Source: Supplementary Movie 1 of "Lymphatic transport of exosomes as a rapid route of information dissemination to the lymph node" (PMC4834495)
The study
The authors label exosomes (small vesicles secreted by cells) with fluorescent dyes, inject them into the skin of living mice, and use near-infrared imaging to test whether and how the lymphatic system handles them.

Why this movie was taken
It is an example recording from the tail of an anaesthetised mouse (the methods describe eight-week-old male Balb/C, hair removed). A 10 µl bolus with 10 µg of exosomes, probably from the human ovarian cancer line HEY (the caption does not say), is injected intradermally at the tail tip. Exosomes carry IRDye 800CW, the near-infrared dye imaged here, and PKH67, used for later tissue analysis. Brighter grey means more near-infrared signal. Single view, centred on the tail 10 cm from the injection site, towards the tail base; the field includes two collecting lymphatic vessels, one higher and one lower. Methods: recording starts just before injection, 1 frame per second, 50 ms exposure. Played at 10X speed; no clock or scale bar in the frames.

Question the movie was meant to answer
Does labelled material appear in this part of the tail after injection, and if so when, where and in what pattern?

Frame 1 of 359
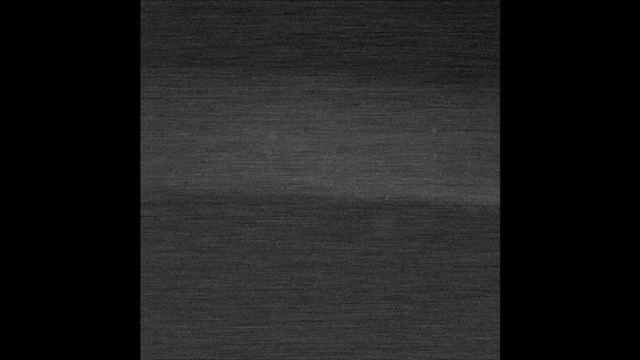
The mouse tail drains its skin through a simple lymphatic route. Blind-ended initial lymphatics in the dermis take up interstitial fluid through loose, flap-like endothelial junctions and pass it to collecting vessels running toward the tail base and the lymph nodes beyond. In other work, each collector is a chain of lymphangions, segments bounded by one-way valves and wrapped in muscle that contracts spontaneously, so lymph often advances in discrete packets. Particles tens of nanometres across tend to enter this route because blood capillary walls largely exclude them; exosomes, roughly 30 to 150 nm, fall near that range. The bolus at the tail tip therefore tests whether exosomes enter the lymphatics and are carried 10 cm, and whether they travel steadily or in pulses. The IRDye 800CW signal marks dye, so it cannot alone prove that vesicles arrive intact.

At this moment the two collectors carry no detectable label. The tail appears only as a faint, broad band, probably weak tissue autofluorescence or stray excitation light, with no bright line along its length. That fits a baseline before dye arrives, but says nothing about whether the unlabelled vessels are already contracting and moving lymph.

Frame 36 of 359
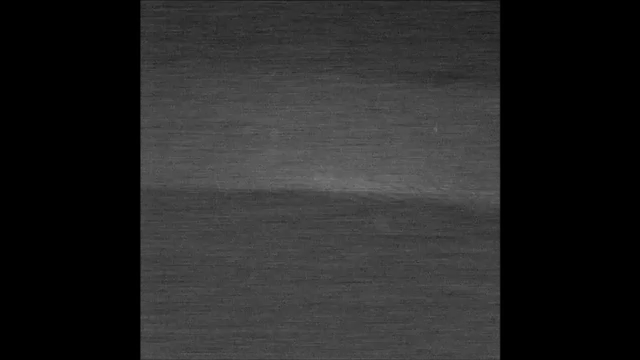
Label has reached the lower collector, which now carries a first faint packet of lymph. A weak near-infrared streak enters the field by about frame 5 to 7 and fills the nearer half by frames 13 to 17. The entry end then fades, and from about frame 21 the brightest part sits near mid-field, where it still is at frame 36. A patch that advances and empties behind is a discrete bolus rather than steady filling, and if lymph is draining normally this direction is toward the tail base.

The front crosses half the field in roughly 10 seconds and then stops, as if one stroke or push has ended; a contraction with closing valves or a brief rise in pressure at the injected tip could each do this. At that pace, and guessing a tail 3 to 4 mm wide, lymph moves about half a millimetre per second and would need minutes to cover 10 cm. Either injection pressure drove label much faster farther down the tail, or the clip begins some time after the injection. The upper collector shows no distinct signal, and the general brightening extends beyond the tail, so it does not indicate dye spreading through tissue.

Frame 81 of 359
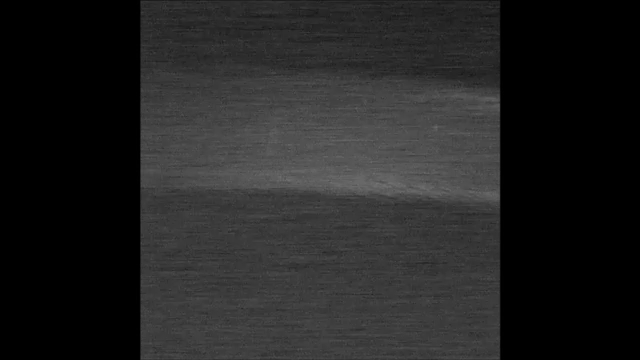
The second collector has now probably begun carrying label, so the tail tip appears to drain through both vessels, with staggered arrival. A trace shows where the upper collector enters the field around frame 59; by frames 73 to 81 it is a distinct streak reaching about a quarter of the way across. Both vessels fill from the same end, supporting transport from the injection site toward the tail base. The lag may reflect different uptake at the tip, different flow resistance, or independently timed pumping.

In the lower collector, the earlier label lingers near mid-field, then the entry end brightens again by frame 81, after being dim at frame 73. This is probably a fresh packet arriving behind the first. Renewed delivery makes one initial injection push a less complete explanation and fits intermittent lymphangion pumping, but no wall contraction is resolved, and residual injection pressure could still contribute. Label stays along the two vessel paths, with no clear leakage into surrounding skin.

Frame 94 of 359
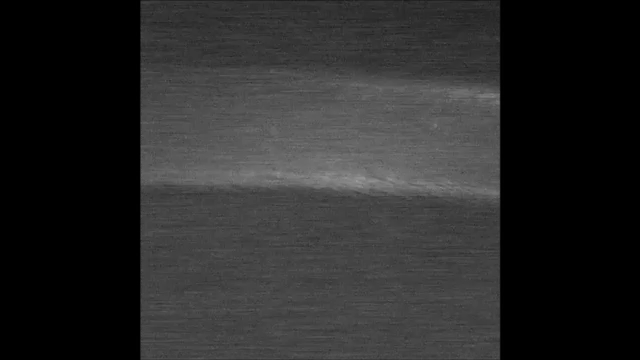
The lower collector now drives its second packet right across the field, farther than the first, which had stopped near mid-field. The entry half and the middle load from about frame 80 to 91. Then, between frames 91 and 92, the whole far half brightens at once out to the tail-base end while the entry half dims, and the new distribution persists through frame 94. Label moving on along such a length within about one second looks like a sudden ejection, as if lymphangions contracted and valves opened ahead of them. Neither walls nor valves are resolved, and a pulse of pressure from the tip or a few unrecorded seconds could look similar. The tail also jerks slightly around frames 84 to 85, after loading has begun and well before the ejection, so movement may have helped the loading but does not by itself explain the release.

The upper collector keeps gaining label steadily, with a faint extension toward mid-field and no surge to match its neighbour's loading or emptying. The two vessels therefore probably fill on separate schedules, as independent pacemaking or unequal supply would allow.

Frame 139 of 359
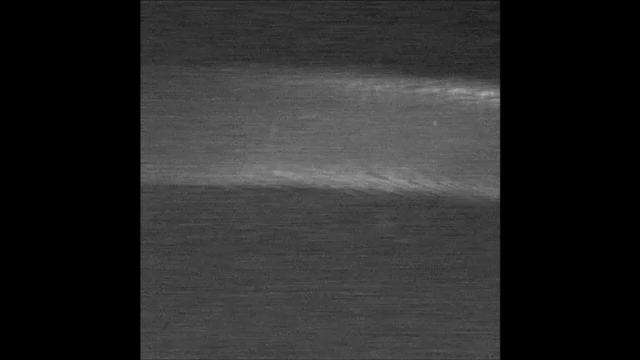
The upper collector keeps loading with label while the lower one receives no obvious new packet, so the two vessels increasingly look like separately supplied or separately pumped routes. From frame 94 to 139 the upper vessel's entry end brightens progressively, and its streak lengthens toward mid-field, becoming the brighter of the two. This build-up is slow, unlike the lower vessel's abrupt advances. It probably reflects more label arriving than leaving, through continuous inflow or small strokes too weak or brief to resolve here.

The lower collector is in a pause: its label stays spread around mid-field and its entry end remains dim. Label that neither clears nor visibly slips back fits a lull between contractions with closed valves holding lymph in place, although stagnant lymph without a backward pressure gradient would look the same. The patchiness along both vessels may come from overlying skin texture, so it should not be read as individual lymphangions.

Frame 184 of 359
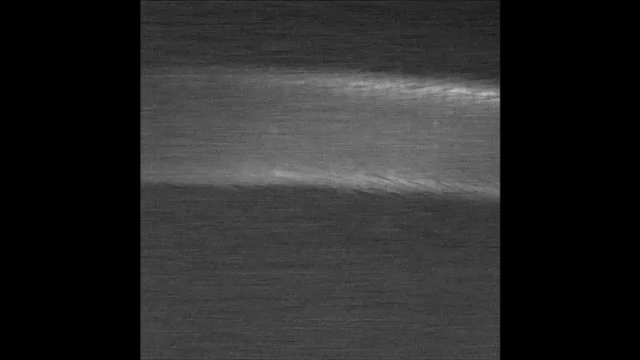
The upper collector continues to gain label, while the lower one holds its load until the very end of this stretch. From frame 139 to 184 the upper vessel's entry half gains roughly two-fifths more signal above its starting level, and by frames 177 to 184 its faint leading part extends a little past mid-field, toward the tail base. This slow advance, with no dimming behind it, means inflow still exceeds onward transport. Steady inflow, or small strokes blurred together, would explain it better than one large ejected packet.

The lower collector's label keeps much the same spread and brightens only slightly until about frame 180; in the last few frames its entry end begins to brighten, perhaps the start of another load. If each frame is one recorded second, nearly 90 seconds have passed since the second packet moved on, longer than the roughly 75 seconds between the first two, so packets are not evenly spaced so far. Anaesthesia can alter lymphatic pumping in other work (PMC13568506), and fading injection pressure or a smaller supply from the tip could also contribute. The retained label still does not distinguish closed valves from stagnant lymph.

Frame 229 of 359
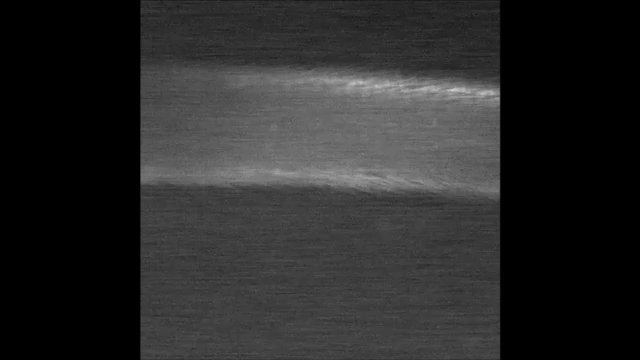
The lower collector sends a third packet through the whole field and largely clears it. Its entry end brightens from about frame 184, the middle by 191 to 193, and the end toward the tail base by about 203, so the front crosses the field in roughly 20 seconds. Dimming follows along the same path: the entry half falls by about 201, the middle by 206 to 211, and the far end by about 212 to 218, although the far end stays somewhat brighter than before. A rise and a fall that both travel toward the tail base are a moving packet rather than gradual filling. Its loading begins about 100 seconds after the second packet's, against about 75 between the first two. A pulse this long after the bolus, with no jerk of the tail, makes the initial push or tail movement alone less likely and favours intermittent pumping, although contractions remain unresolved. The skin between the vessels brightens as the packet loads and dims slightly after it leaves, which suggests much of that change is light scattered from the vessel.

The upper collector shows no matching clearance. Its entry half stops gaining quickly after about frame 195 and then rises only slowly, while label farther along still creeps toward the tail base. One vessel pulsing while its neighbour keeps its label supports separate control or supply of the two routes.

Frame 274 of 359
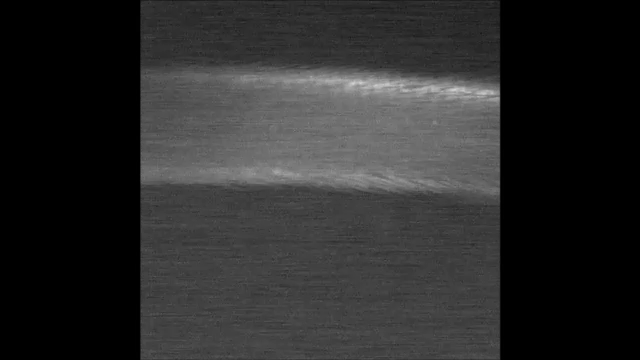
The lower collector has entered another pause, while the upper one goes on passing label slowly toward the tail base. From frame 229 to 274 the lower vessel shows no brighten-then-shift sequence, and its signal is almost perfectly flat from end to end, with a dim entry end. About 90 seconds have passed since the third packet began to load, within the range of earlier gaps of roughly 75 and 100 seconds, so this quiet spell does not show that pumping has stopped.

In the upper collector, the faint leading part past mid-field becomes somewhat clearer and longer, while the entry half stays bright and gains only slightly. Label is therefore moving onward and being replaced from behind, probably by steady inflow or strokes too small to resolve.

Both vessels retain label several minutes into the recording, with no distinct spread of label into the skin between them. The diffuse glow there rises only a little while the lower vessel is idle. It could be light scattered from the slowly filling upper vessel, so slight leakage cannot be excluded.

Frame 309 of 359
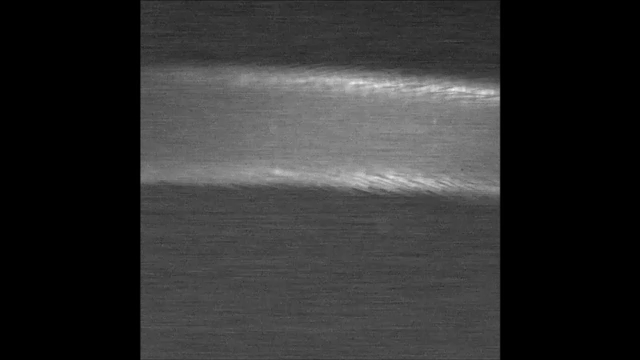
The lower collector ends its pause by loading a fourth packet, the largest so far. Its entry end starts to brighten around frames 283 to 286, the front reaches mid-field by about 291, and the entry half is fully loaded by about 300 and stays so through 309. The onset comes about 100 seconds after the third packet's, so the spacings are now roughly 75, 105 and 100 seconds, a slow, loosely repeating rhythm. Recurrence nearly five minutes into the recording, with the tail still, further favours intermittent lymphatic pumping, with residual injection pressure an increasingly poor explanation.

This packet has not moved on. The third packet's entry half emptied about 14 seconds after it brightened, whereas this one is still bright after about 20, and only a small gain reaches the tail-base end. Downstream segments may be fuller and resist outflow, or the next contraction may simply be late, leaving the vessel distended.

The upper collector gains a little in the same seconds, but with no surge and clearance of its own. The skin between the vessels also brightens along with the load, which is too fast for dye spreading through tissue and fits light scattered from the fuller vessel.

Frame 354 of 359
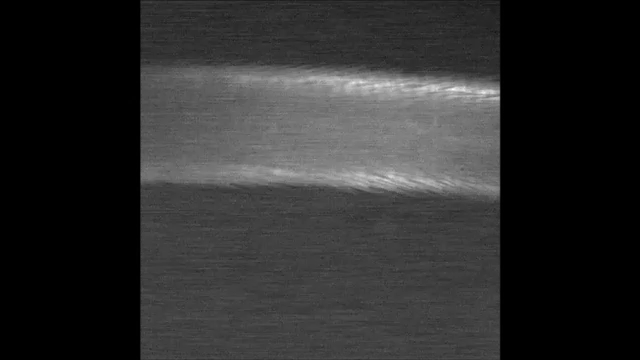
The lower collector holds its fourth load in place. From frame 309 to 354 its entry half keeps essentially all its brightness relative to the surroundings, and label past mid-field does not increase, so there is no measurable leak onward toward the tail base and no brighten-then-shift sequence. The third packet's entry half emptied within about 14 seconds; this one has stayed full for nearly a minute. Label neither advancing nor slipping back fits lymph held between closed valves in a relaxed, distended stretch, or raised resistance downstream; a missing pressure gradient would look the same. The loading itself is clear, but its lack of release shows that filling and ejection need not keep the same rhythm. No fifth load appears, and only about 68 seconds have passed since the fourth began, less than any earlier gap.

The upper collector stays bright and still gains a few percent along its entry half, so inflow only slightly exceeds outflow. Nearly six minutes in, label remains concentrated along both routes. This supports lymphatic uptake and transport of dye, though not proof of intact exosomes.

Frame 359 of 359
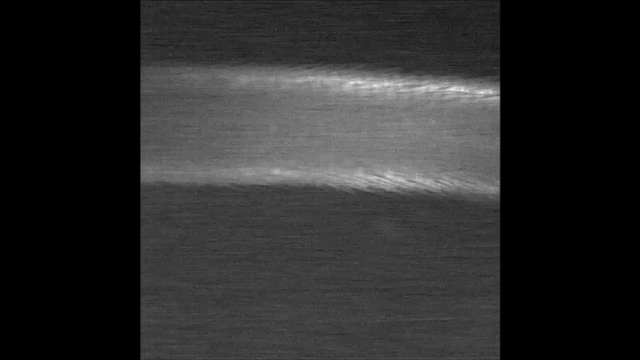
Neither collector visibly changes its transport over these last five seconds. Both still hold label along their paths, and the small differences in brightness are no larger than frame-to-frame flicker. The lower vessel's fourth load is not sent on and no fifth arrives. About 73 seconds have passed since that load began, still just short of the shortest earlier gap, so the recording ends too soon to tell a slowed rhythm from an ordinary pause.

Over the whole movie, label reached this part of the tail within seconds of the recording's start and stayed mainly in the two collectors. The lower one took in four packets: the first stopped near mid-field, the second and third crossed the field, and the fourth stayed where it loaded. The upper one filled gradually. This pattern supports lymphatic uptake and intermittent transport, probably by lymphangion pumping, although no contraction was resolved here. In isolated rat vessels, packets seen by near-infrared imaging coincide with vessel contraction (PMC6639358). Whether the dye remained on intact exosomes needs other evidence, such as vesicles recovered from the draining nodes.

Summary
Mouse tail skin drains through initial lymphatics into collecting vessels, which in other work pump lymph toward the tail base by contracting between one-way valves. Assuming one frame per second, both collectors lack detectable label at frame 1. The lower collector shows a faint streak by about 5 to 7 s, and its first packet stops near mid-field by about 21 s. The upper collector begins to label at about 55 to 59 s.

The lower vessel then works intermittently. A second packet loads from about 80 s and jumps to the far end between frames 91 and 92. A third loads from about 184 s, crosses the field in roughly 20 s and has largely cleared by 218 s. A fourth and largest load begins near 286 s and is still held at 359 s. The upper vessel instead fills gradually, its label extending past mid-field by 184 s; its entry half gains much more slowly after about 195 s but never quite levels off. Lymphangion pumping probably drives the lower vessel's packets, but contractions and valves are unresolved, and injection pressure may contribute, especially early.

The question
The movie answers this clearly for the dye, but only partly for exosomes. Near-infrared signal is absent from both collectors at frame 1 and appears in the lower one by about frame 7 and the upper by about frame 59. It is plain in both by frame 94 and remains there through frame 359. It stays concentrated along two routes. The lower vessel takes in four packets, beginning near frames 5, 81, 184 and 286; the first stops near mid-field, the second and third cross the field, and the fourth stays put. The upper vessel fills progressively. Delay after injection is uncertain because the injection moment is not shown. The dye cannot show whether exosomes arrived intact.

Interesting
First, the two collectors deliver label differently. Rat tails injected at the tip behave alike: the first vessel to light up brightens abruptly, the second usually more gradually and often 20 s or more later (PMC3744037). This could mean independent pacemaking, or unequal supply from the tip. I am fairly sure of the difference, unsure of its cause. Injecting each side of the tip separately while imaging wall motion would test it.

Second, label is present about 7 s into the clip, yet packets cross this field in only about 12 to 25 s. If the tail is 3 to 4 mm wide (a guess), that is about half to one millimetre per second, far slower than the more than 1 cm per second that 10 cm in 7 s would need. The clip may start after the injection, or injection pressure may have driven label faster at first. Confidence is moderate, because there is no scale or clock. Slow infusion at measured pressure, with timestamps, would test it.

Third, the lower vessel takes in its packets about 75, 105 and 100 s apart, but release varies: the second moves on within about one second, the third over many seconds, and the fourth not at all. Downstream filling or weakening strokes could hold the last load; a few unrecorded seconds could exaggerate the second packet's jump. Confidence in the cause is low. Longer, faster recordings and pumping-pressure measurements would help. The skin between the vessels also glows more than at the start, but it brightens within seconds of the later loads, which favours scattered light over leakage. Tissue sections showing PKH67 relative to vessel walls, with a free-dye control, would settle that.

